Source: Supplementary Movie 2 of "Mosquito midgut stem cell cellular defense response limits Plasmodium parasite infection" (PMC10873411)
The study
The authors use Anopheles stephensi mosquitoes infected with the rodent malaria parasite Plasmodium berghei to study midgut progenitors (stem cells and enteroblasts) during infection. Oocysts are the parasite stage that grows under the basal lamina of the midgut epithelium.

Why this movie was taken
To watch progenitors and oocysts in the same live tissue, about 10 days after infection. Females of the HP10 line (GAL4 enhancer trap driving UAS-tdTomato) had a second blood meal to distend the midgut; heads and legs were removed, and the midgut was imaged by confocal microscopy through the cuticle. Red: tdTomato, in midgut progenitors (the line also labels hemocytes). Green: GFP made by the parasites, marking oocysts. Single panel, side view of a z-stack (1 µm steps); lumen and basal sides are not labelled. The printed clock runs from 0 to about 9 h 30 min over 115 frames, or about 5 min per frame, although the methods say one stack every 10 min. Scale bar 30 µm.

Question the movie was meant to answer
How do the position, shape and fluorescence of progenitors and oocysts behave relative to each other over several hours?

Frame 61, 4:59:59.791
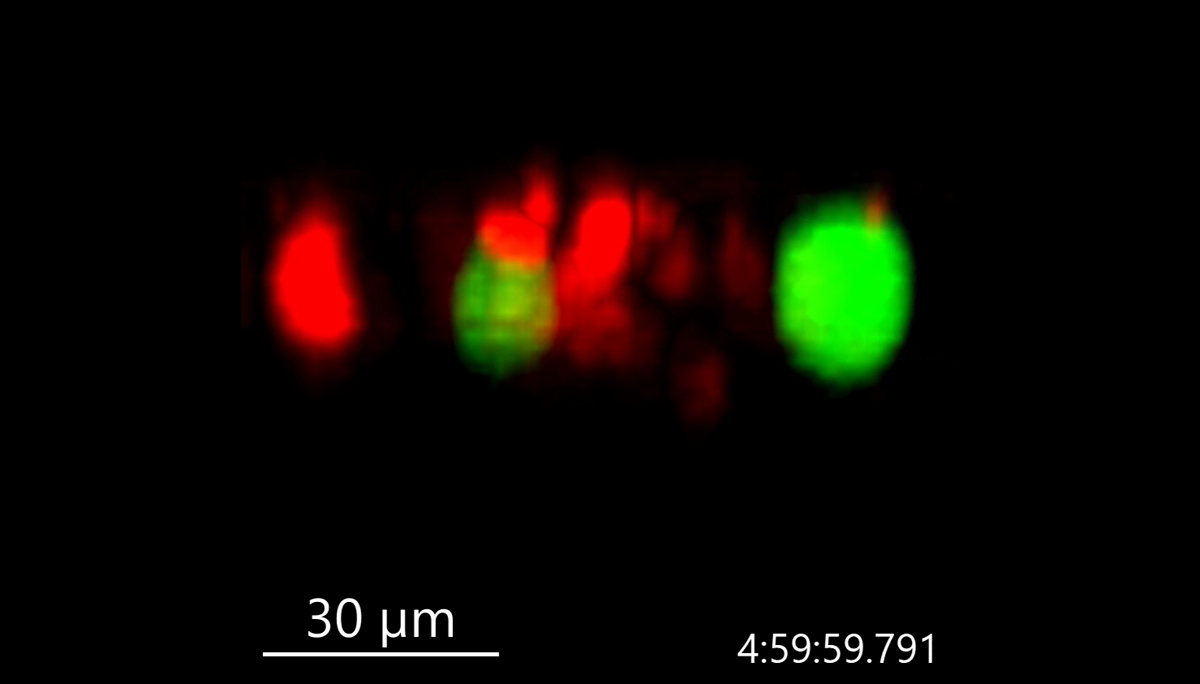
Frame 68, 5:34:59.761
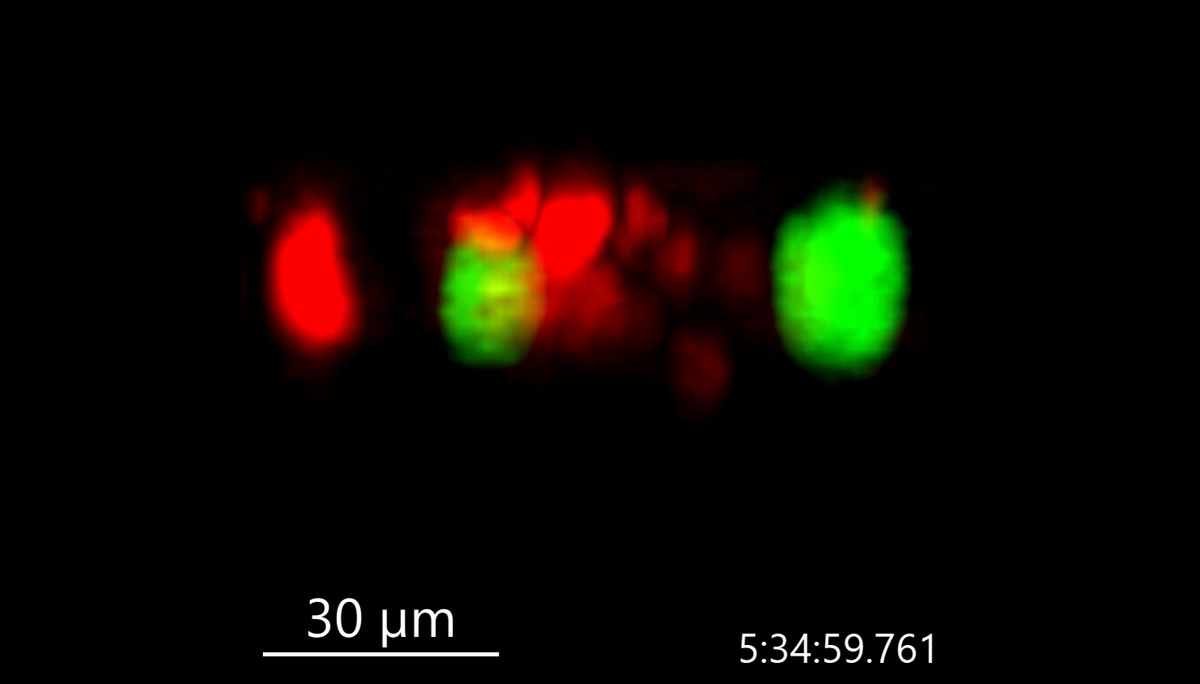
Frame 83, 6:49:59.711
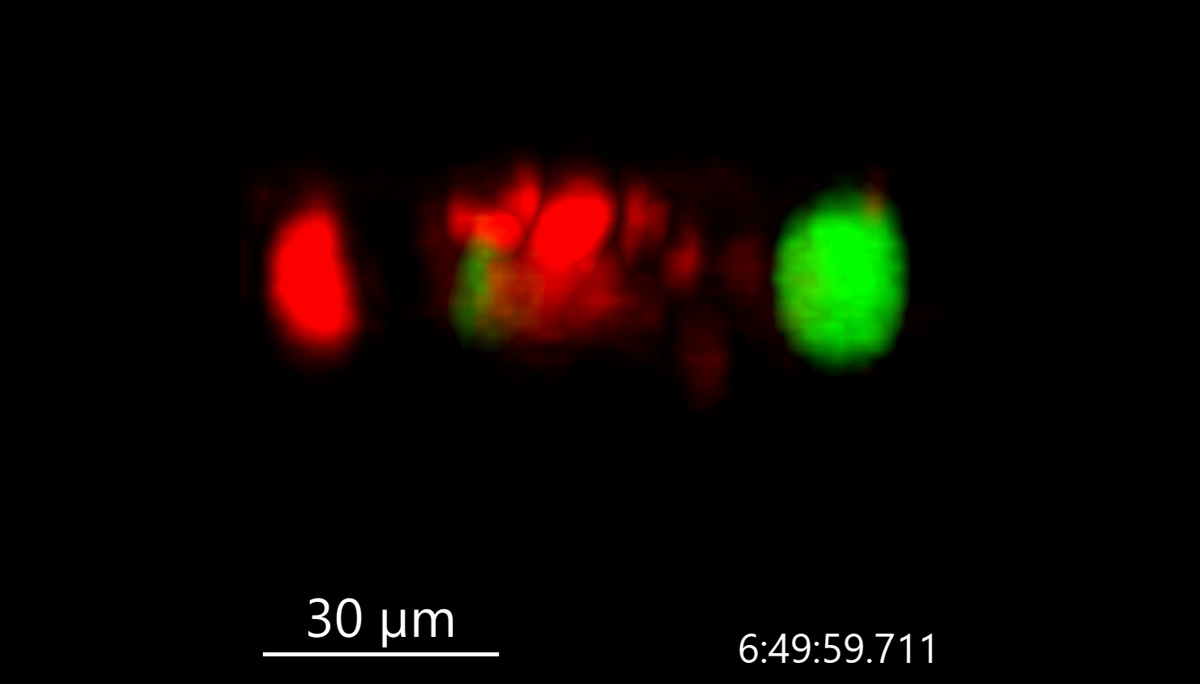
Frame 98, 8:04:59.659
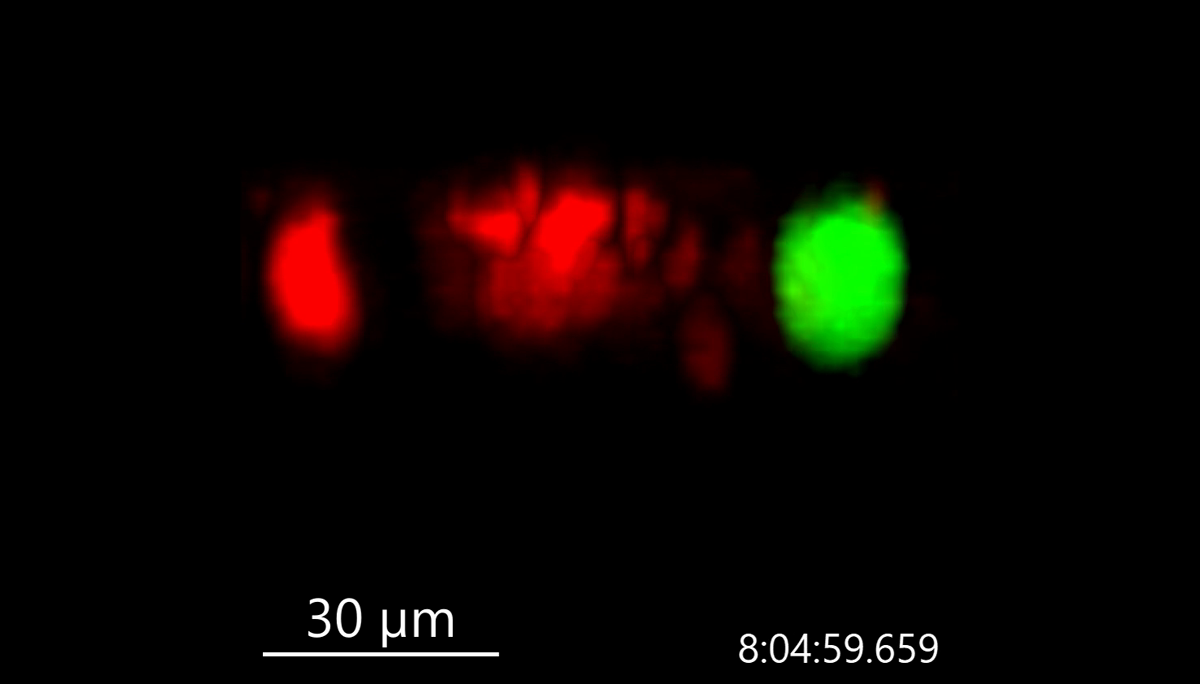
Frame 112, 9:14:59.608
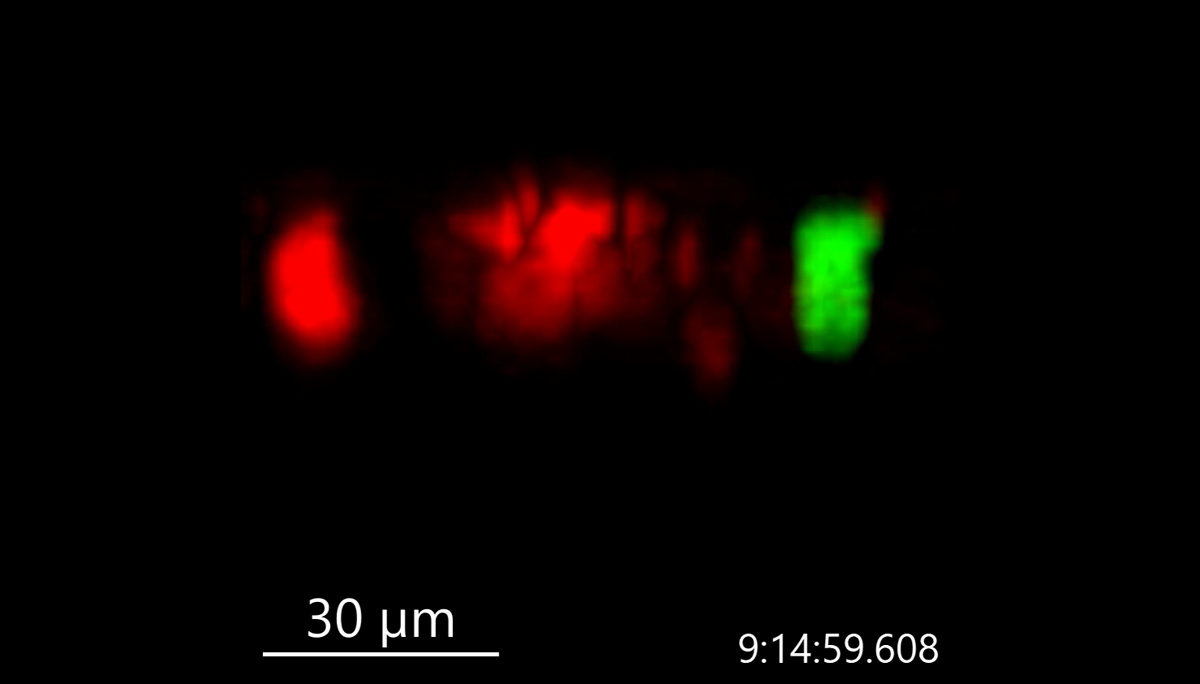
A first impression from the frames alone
Smaller oocyst abruptly loses GFP from the cluster-facing side and disappears in place after hours of contact with one progenitor-like cell. Seen: the smaller oocyst is a full, bright profile at 6:10. By 6:30 its cluster-facing half is depleted, by 6:50 to 7:15 only a thin far-side strip remains, and by 7:50 nothing is visible. Neighbouring host cells and the larger oocyst hardly change, so drift, focus and bleaching fit poorly. My notes put the peak at 6:15 and the first one-third loss within five minutes, and the companion top view shows GFP withdrawing first from the rim under the cap. Inference: a local breach of the oocyst wall, or quenching inside a dying parasite, starting near the contacting cell. Progenitor-associated killing of an established oocyst is not explained by the background. One event does not show cause.

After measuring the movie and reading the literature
Malaria oocyst goes dark from one side first
In a living mosquito gut, a malaria oocyst lying against a gut progenitor-like cell suddenly lost its green label, starting near that cell; the source paper already shows this as killing, but in these movies contact was neither enough nor clearly needed for such a loss.

What could not be shown comes first. These movies have no capsule marker, second parasite reporter or ablation, so breach, quenching and cause are untested. Two checks went against a contact rule. In Movie 4, 2 of 3 measured oocysts touched by red cells kept their GFP for 12 h. And in the main movie the large oocyst began losing GFP on its right edge, where red was near zero, while the rim at its one red speck held longer.

The event itself is real: one oocyst, two projections. Its GFP climbs slowly, jumps 20% in one frame at 6:15 and falls 31% in the next. It passes below threshold by 7:25 in side view, with traces until about 8:05 from above. The large oocyst changes by under 3% in those two steps, so illumination is not the cause.

From above, loss starts at the capped rim (0.35 and 0.62 of earlier GFP) while the opposite top rim holds. The side view is weaker: the right side dims more, but the left edge dims too, and sector GFP does not track red (r = -0.10). The red cell neither advances nor takes up green, so shading and engulfment fit poorly.

Across the 3 oocysts that lost GFP, all did so abruptly and locally, and 2 started on the contacted side: this one and the day-14 oocyst, which lost its cell-flanked upper half. This fits progenitor-linked damage, at about 50%. Contact-independent death is close behind, at about 40%, since 85% of day-10 oocysts touch progenitors anyway (Fig. 1M). A green border that lasts about 25 min suggests collapsed or compartmented cytoplasm rather than an evenly draining hole; that is inference.

The main event is not new. The paper says progenitors press the oocyst until integrity is lost and GFP released, and suggests a local capsule-damaging factor. Its Fig. 4A '6h' panel shows the half-depleted oocyst. The nearest independent paper, PMC10721906, reports local capsule breakdown during sporozoite exit, without host cells. What is left is modest: kinetics, the pre-loss rise (2 of 3), and the two counter-cases. Fig. 4 itself shows both the narrowed large oocyst at 9h and the persistent capped neighbours at 12h, but the text read does not discuss them. The printed 5 min clock conflicts with the stated 10 min interval, so rates may be off twofold.

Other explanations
1. Death or stress independent of contact (laser, decapitated mosquito, intrinsic failure): about 40%. For: the large oocyst collapses late from an edge without bright red; contacted day-14 neighbours persist; 85% of day-10 oocysts touch progenitors anyway (Fig. 1M), so contact is expected by chance. Against: contact-side onset in 2 of 3; onsets nearly 2 h apart in the day-10 pair.
2. Quenching or acidification in a still-closed oocyst: about 10%, can coexist. For: dims in place. Against: local front. Untestable here.
3. Shading, focus or bleaching: under 5% for the onset. For: the slow dimming and recovery before frame 75 tracks apparent depth. Against: steady red cell and oocyst extent at onset.
4. Sporozoite exit: under 5% for the small oocyst (established knowledge: small, day 10, about 19 °C).
5. Engulfment by the red cell during loss: under 5%; red does not advance and GFP does not enter it.
Cell identity is a further gap: HP10 also labels hemocytes, though the authors say they never saw them cross to oocysts.

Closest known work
PMC10873411 (source, opened): the same event with the same interpretation. Left as additional: kinetics, rim mapping, the large oocyst's loss away from its red speck, and contacted neighbours that persist.
PMC10721906 (passages read), nearest independent paper: local breakdown of the P. berghei capsule during sporozoite exit, and bursting of some oocysts in dilute buffer; local opening is similar, but no host-cell contact or killing.
PMC12695668 (passages read): parasites preferentially interact with progenitors during traversal in Anopheles gambiae; no oocyst killing in the passages read.
PMC5540282, PMC3475675 (search listings only): late-phase limits on oocyst survival; effector not imaged.
PMC5262382 (search listing only): sporozoite egress imaged in situ.

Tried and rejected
Duplicates or splices: none. Lamp jump at frame 76: rejected (large oocyst +2.0%). Drift at onset: extent unchanged at frames 75-76. Red cell advancing: rejected. Pre-loss rise as a general hallmark: rejected, absent at day 14. Contact-side-first as a general rule: rejected, 2 of 3. Contact as sufficient: rejected, 2 of 3 contacted day-14 oocysts persist. Large oocyst as stable control: rejected. First top-view crop misplaced, redone. My first report gave the large oocyst's drift as 9% and its rise as 10%; the data give about 7% and 8%.

